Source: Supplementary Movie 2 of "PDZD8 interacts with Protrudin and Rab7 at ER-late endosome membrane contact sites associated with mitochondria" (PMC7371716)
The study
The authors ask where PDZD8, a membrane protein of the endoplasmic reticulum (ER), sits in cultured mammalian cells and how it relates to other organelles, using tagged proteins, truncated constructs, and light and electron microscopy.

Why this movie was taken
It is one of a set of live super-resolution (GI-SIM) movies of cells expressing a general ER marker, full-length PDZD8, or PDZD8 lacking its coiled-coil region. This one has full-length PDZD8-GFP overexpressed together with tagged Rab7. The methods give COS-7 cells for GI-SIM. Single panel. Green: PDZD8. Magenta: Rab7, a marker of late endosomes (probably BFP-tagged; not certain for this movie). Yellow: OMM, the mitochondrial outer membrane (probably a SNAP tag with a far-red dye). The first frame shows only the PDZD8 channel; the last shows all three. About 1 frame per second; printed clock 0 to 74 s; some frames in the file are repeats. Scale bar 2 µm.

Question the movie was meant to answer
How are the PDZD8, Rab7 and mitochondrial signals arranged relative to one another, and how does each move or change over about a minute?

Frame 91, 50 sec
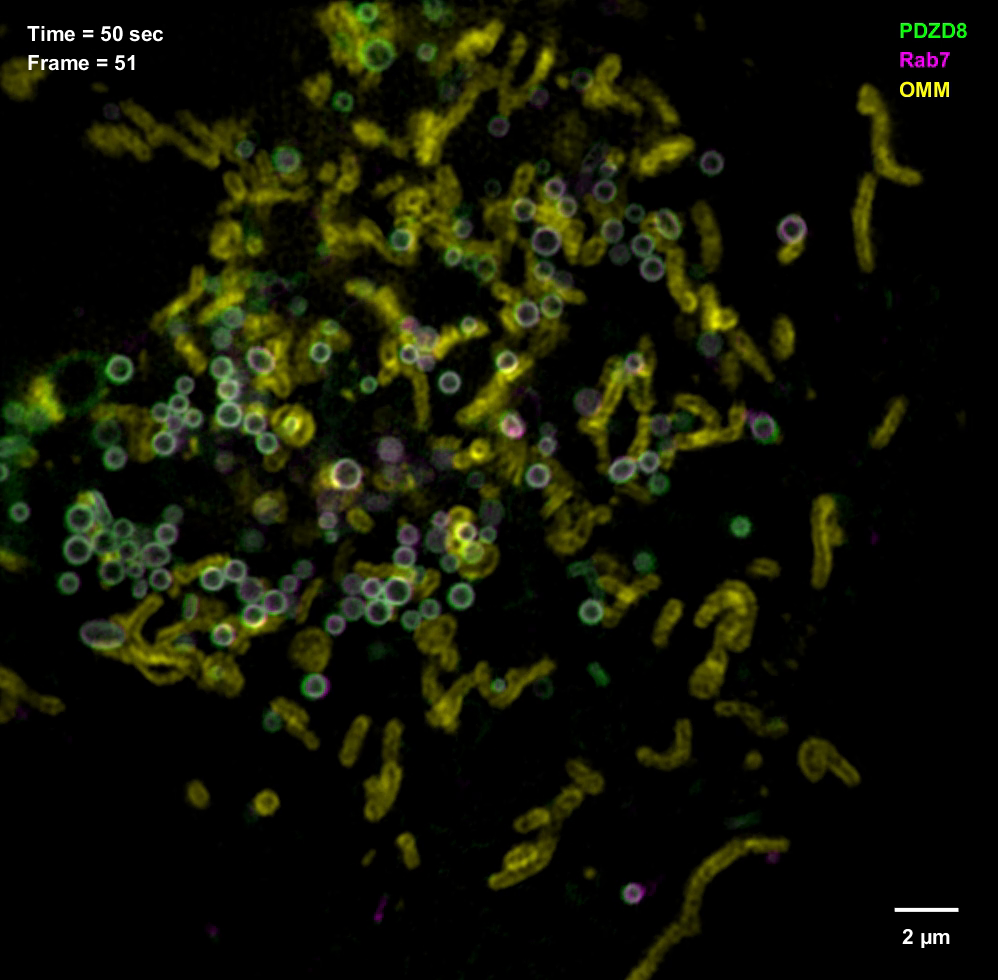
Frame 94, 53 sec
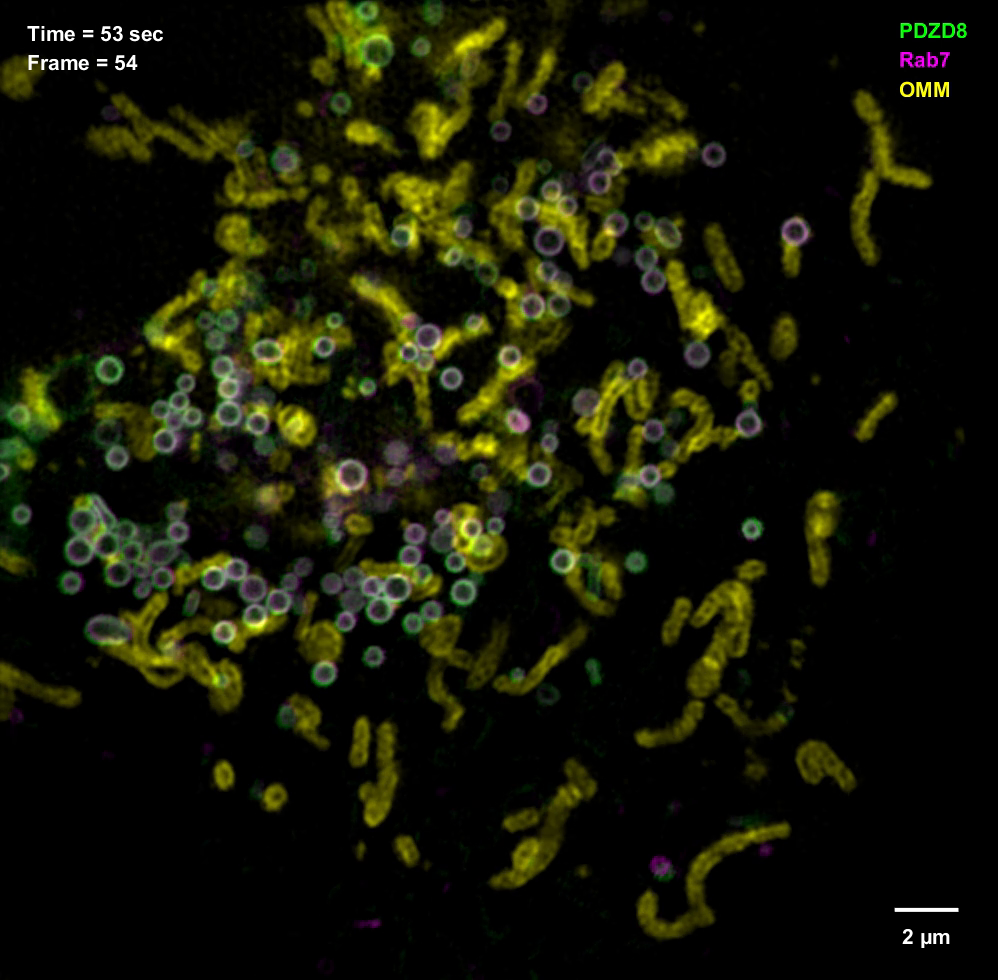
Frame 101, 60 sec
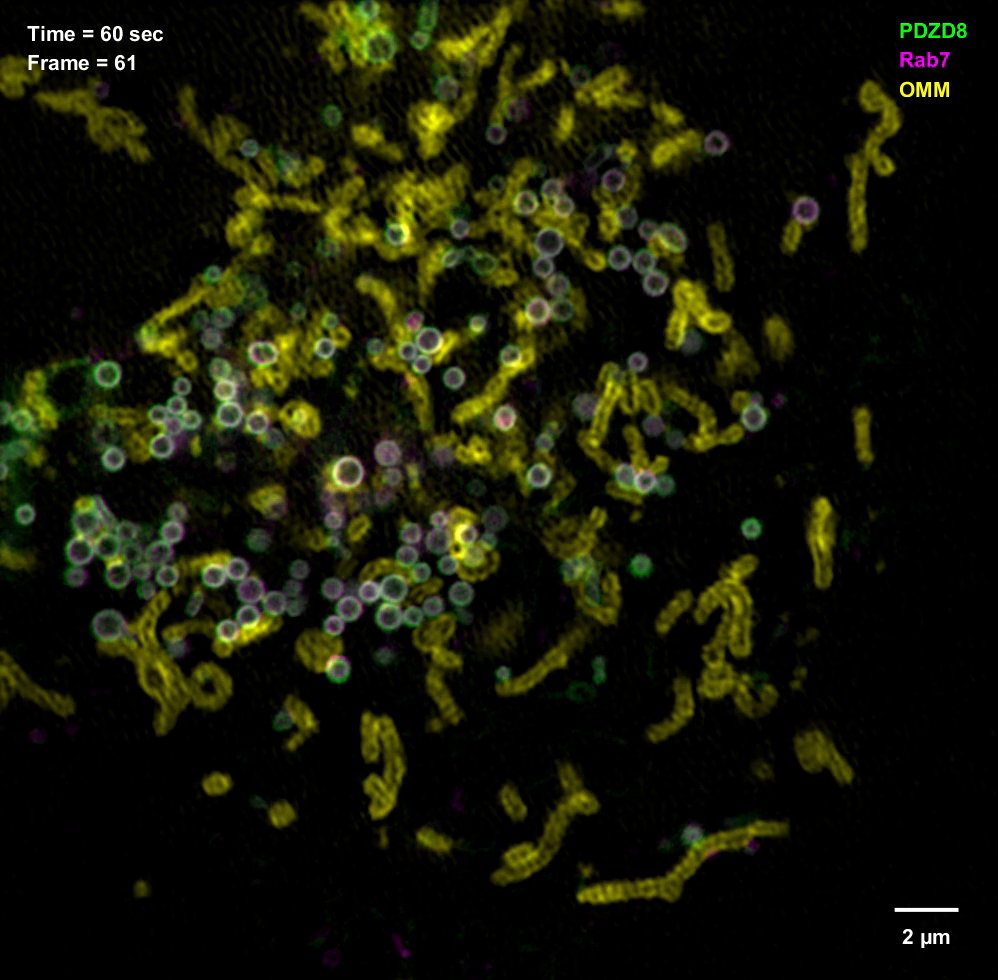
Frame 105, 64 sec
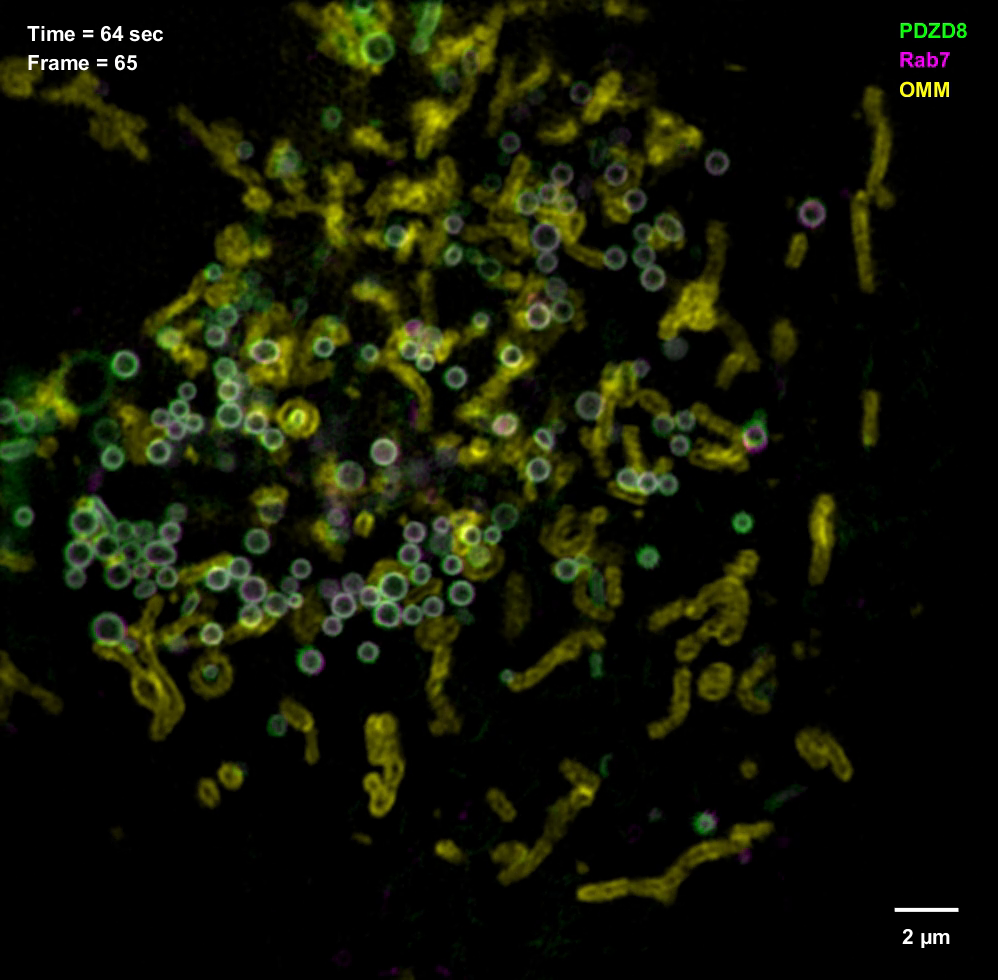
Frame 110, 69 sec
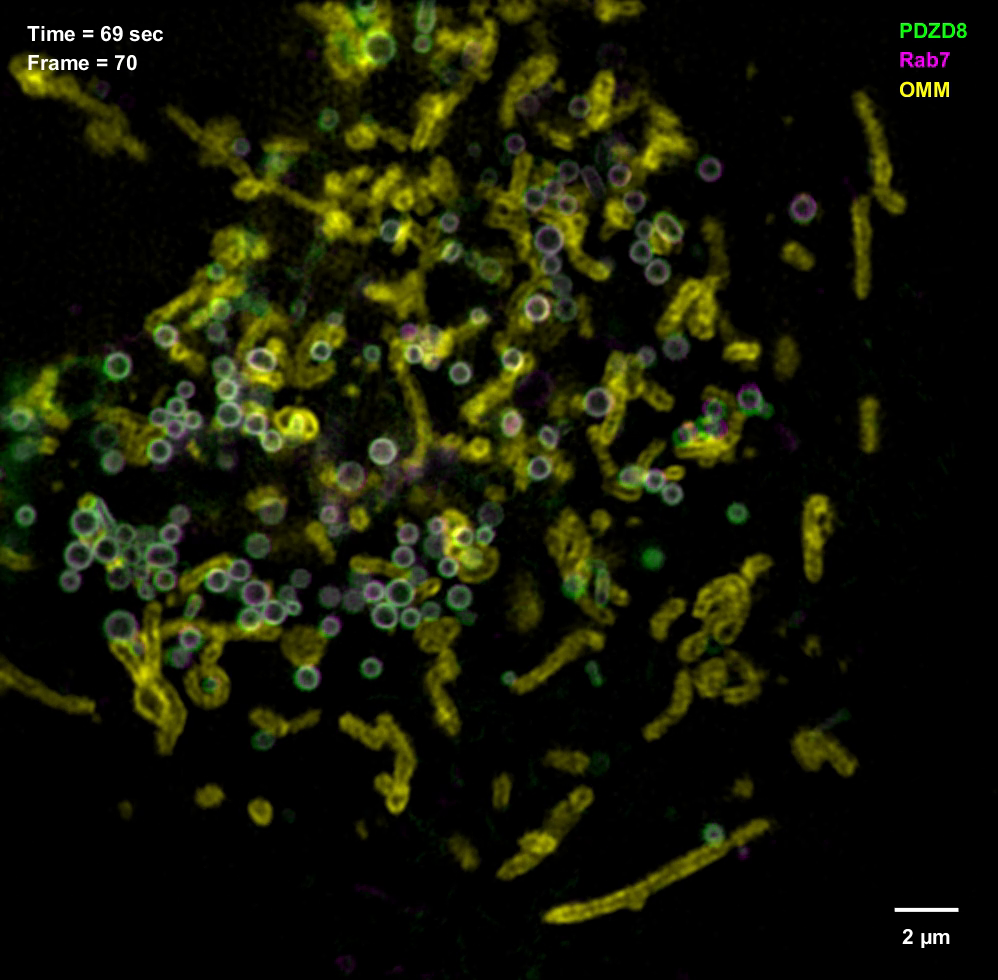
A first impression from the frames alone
The lone endosome seems to change from Rab7-rich to PDZD8-dominant around the time it lands on a mitochondrion. From 0 to about 53 s this endosome looks at least as rich in Rab7 as in PDZD8. After it moves onto the mitochondrial bend at 53-54 s, and still at 64-74 s, PDZD8 dominates its rim. Rab7 bleaching alone does not explain this, because the right-peripheral endosome still looks Rab7-rich late in the movie. In other work, mitochondrial contact can promote Rab7 GTP hydrolysis through Fis1-recruited TBC1D15, so a contact-linked Rab7 loss with PDZD8 left behind is a guess worth testing. The right-peripheral endosome keeps its Rab7 despite long contact with a mitochondrion, which counts against a simple rule. The notes do not discuss this ratio change.

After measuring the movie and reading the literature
Single endosome's colour switch, more likely optical
One vesicle does turn abruptly from Rab7-rich to PDZD8-rich as it jumps onto a mitochondrion, but this was seen once, other vesicles show no consistent change on contact, and its details fit a change of height in the microscope better than removal of Rab7, although a direct test of that optical idea across other vesicles failed.

The optical explanation favoured here lacks its decisive test: no z-stack or bead image exists. An indirect test went against it: in 50 isolated endosomes, filling of the Rab7 ring did not go with a higher PDZD8/Rab7 ratio (21 of 50 positive). I therefore hold it at about 50%, not as shown.

Late endosomes carry Rab7, and ER-anchored PDZD8 gathers on them only if Rab7 can bind GTP (Fig. 2e). The first reader saw a lone endosome turn from Rab7-rich to PDZD8-rich as it landed on a mitochondrion and asked whether contact strips Rab7.

The change is seen. The colours separate cleanly, and one body is followed through a jump of about 2 um at 52-55 s. PDZD8/Rab7 steps up by 1.0 log2. The rest of the field does not step, and 0 of 50 other endosomes steps as far or in the same opposite way. It is one unusual event.

Several details fit poorly with stripping of Rab7. PDZD8 rises as Rab7 falls (+0.37 and -0.63 log2), and in the docking frame only PDZD8 changes; it recovers from a dip during fast motion. The Rab7 image also becomes smaller and more filled, where even loss would only dim the ring. Rab7 intensity returns briefly in frames 104 and 112-113 beside the mitochondrion, though the ring partly opens only in 104. The ratio stays high in 105-107 with contact scored at zero. In 27 other endosomes with and without contact the median change is 0.009 log2 (P = 0.79); one of the 27 exceeds the lone case, but there Rab7 rises as the ring sharpens and contact ends together.

Rab7 and PDZD8 are excited at 405 and 488 nm in nine-exposure sets. I infer a height change with slightly different depths for the two colours. Ratio jitter is shared across the field, showing instrumental influence, though possibly illumination and not focus. A Rab7 tubule seen just before docking could have removed some Rab7 (about 12%). Contact-driven Rab7 inactivation is about 6%.

The source paper uses this movie for motility and adjacency and plots no ratio. The nearest opened paper, PMC9437119, concerns Fis1/TBC1D15-driven untethering; this endosome stays alongside. No other movie can test it (0 of 3). Verdict: observation confirmed for one endosome; contact-driven Rab7 loss not supported; cause untested, more likely optical.

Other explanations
1. Some Rab7 leaves by a Rab7-positive tubule: about 12%. For: wisp in frames 88-93 and magenta patches beyond the mitochondrion in 96-103; Rab7 stays lower afterwards. Against: does not raise PDZD8 or explain the brief returns.
2. PDZD8/ER enrichment on docking: about 8%. For: +0.37 log2, the only channel that changes from frame 94 to 95. Against: it only regains its starting level, about 34,000, after a dip during motion.
3. Contact-driven Rab7 inactivation (Fis1/TBC1D15) with PDZD8 left behind: about 6%. For: lower Rab7 within 1-2 s of docking and an event not seen in 50 others. Against: PDZD8 rises; Rab7 already falls in frame 94 (weak, motion-blurred frame); brief returns in contact; no consistent effect in 27 others; Rab7 that cannot bind GTP (T22N) leaves PDZD8 without endosome rings (Fig. 2e), so PDZD8 should also fall.
4. Swap or merger of two bodies: about 5%. The path is continuous and the green patch stays separate, but the apparent size of the Rab7 body does change.
5. Bleaching, unmixing or display scaling: about 3%. No field step; Rab7 is read from blue alone.
6. Something else: about 6%.

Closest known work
Nearest opened: PMC9437119 (passages read): mitochondrial Fis1/Mid51 recruits TBC1D15 to drive Rab7 GTP hydrolysis and lysosome untethering. Same proposed machinery; differs in that the outcome is untethering, whereas this endosome stays beside the mitochondrion, and I saw no single-rim Rab7 loss in the passages read. PMC7371716 (source, passages and figures read): same movie; no ratio change. PMC7985376 (opened, passages read): TBC1D15 and Rab7-GTP control contact untethering in neurons. PMC8458453 (not opened, listing only): PDZD8 coiled coil bound to GTP-Rab7. PMC11289499 (not opened, listing only): focal-plane offsets cause artefacts in a different SIM type. What is left as new is one unexplained ratio switch in one endosome.

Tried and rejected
Went against my reading: ring filling versus ratio in 50 endosomes (21 of 50 positive; 17 of 50 for the channel difference, P = 0.03, wrong direction), size of step versus change in filling (rho -0.24, P = 0.09), 0 of 50 with the same opposite change; no relation across endosomes. Corrected from my first draft: the Rab7 ring does not reopen in frames 112-113, only its intensity returns; field-wide jitter is not shown to be focus.
Rejected: bleaching (no field step); a consistent contact effect (27 others, none; the measure does detect the lone case, +0.74 log2). The one larger value (+0.86, near 340,133) gains Rab7 as its ring sharpens and as contact ends, so focus and contact are confounded there. Steps in checks include dim or crowded tracks; a check uses a stricter set. Other movies: not separable or no Rab7.

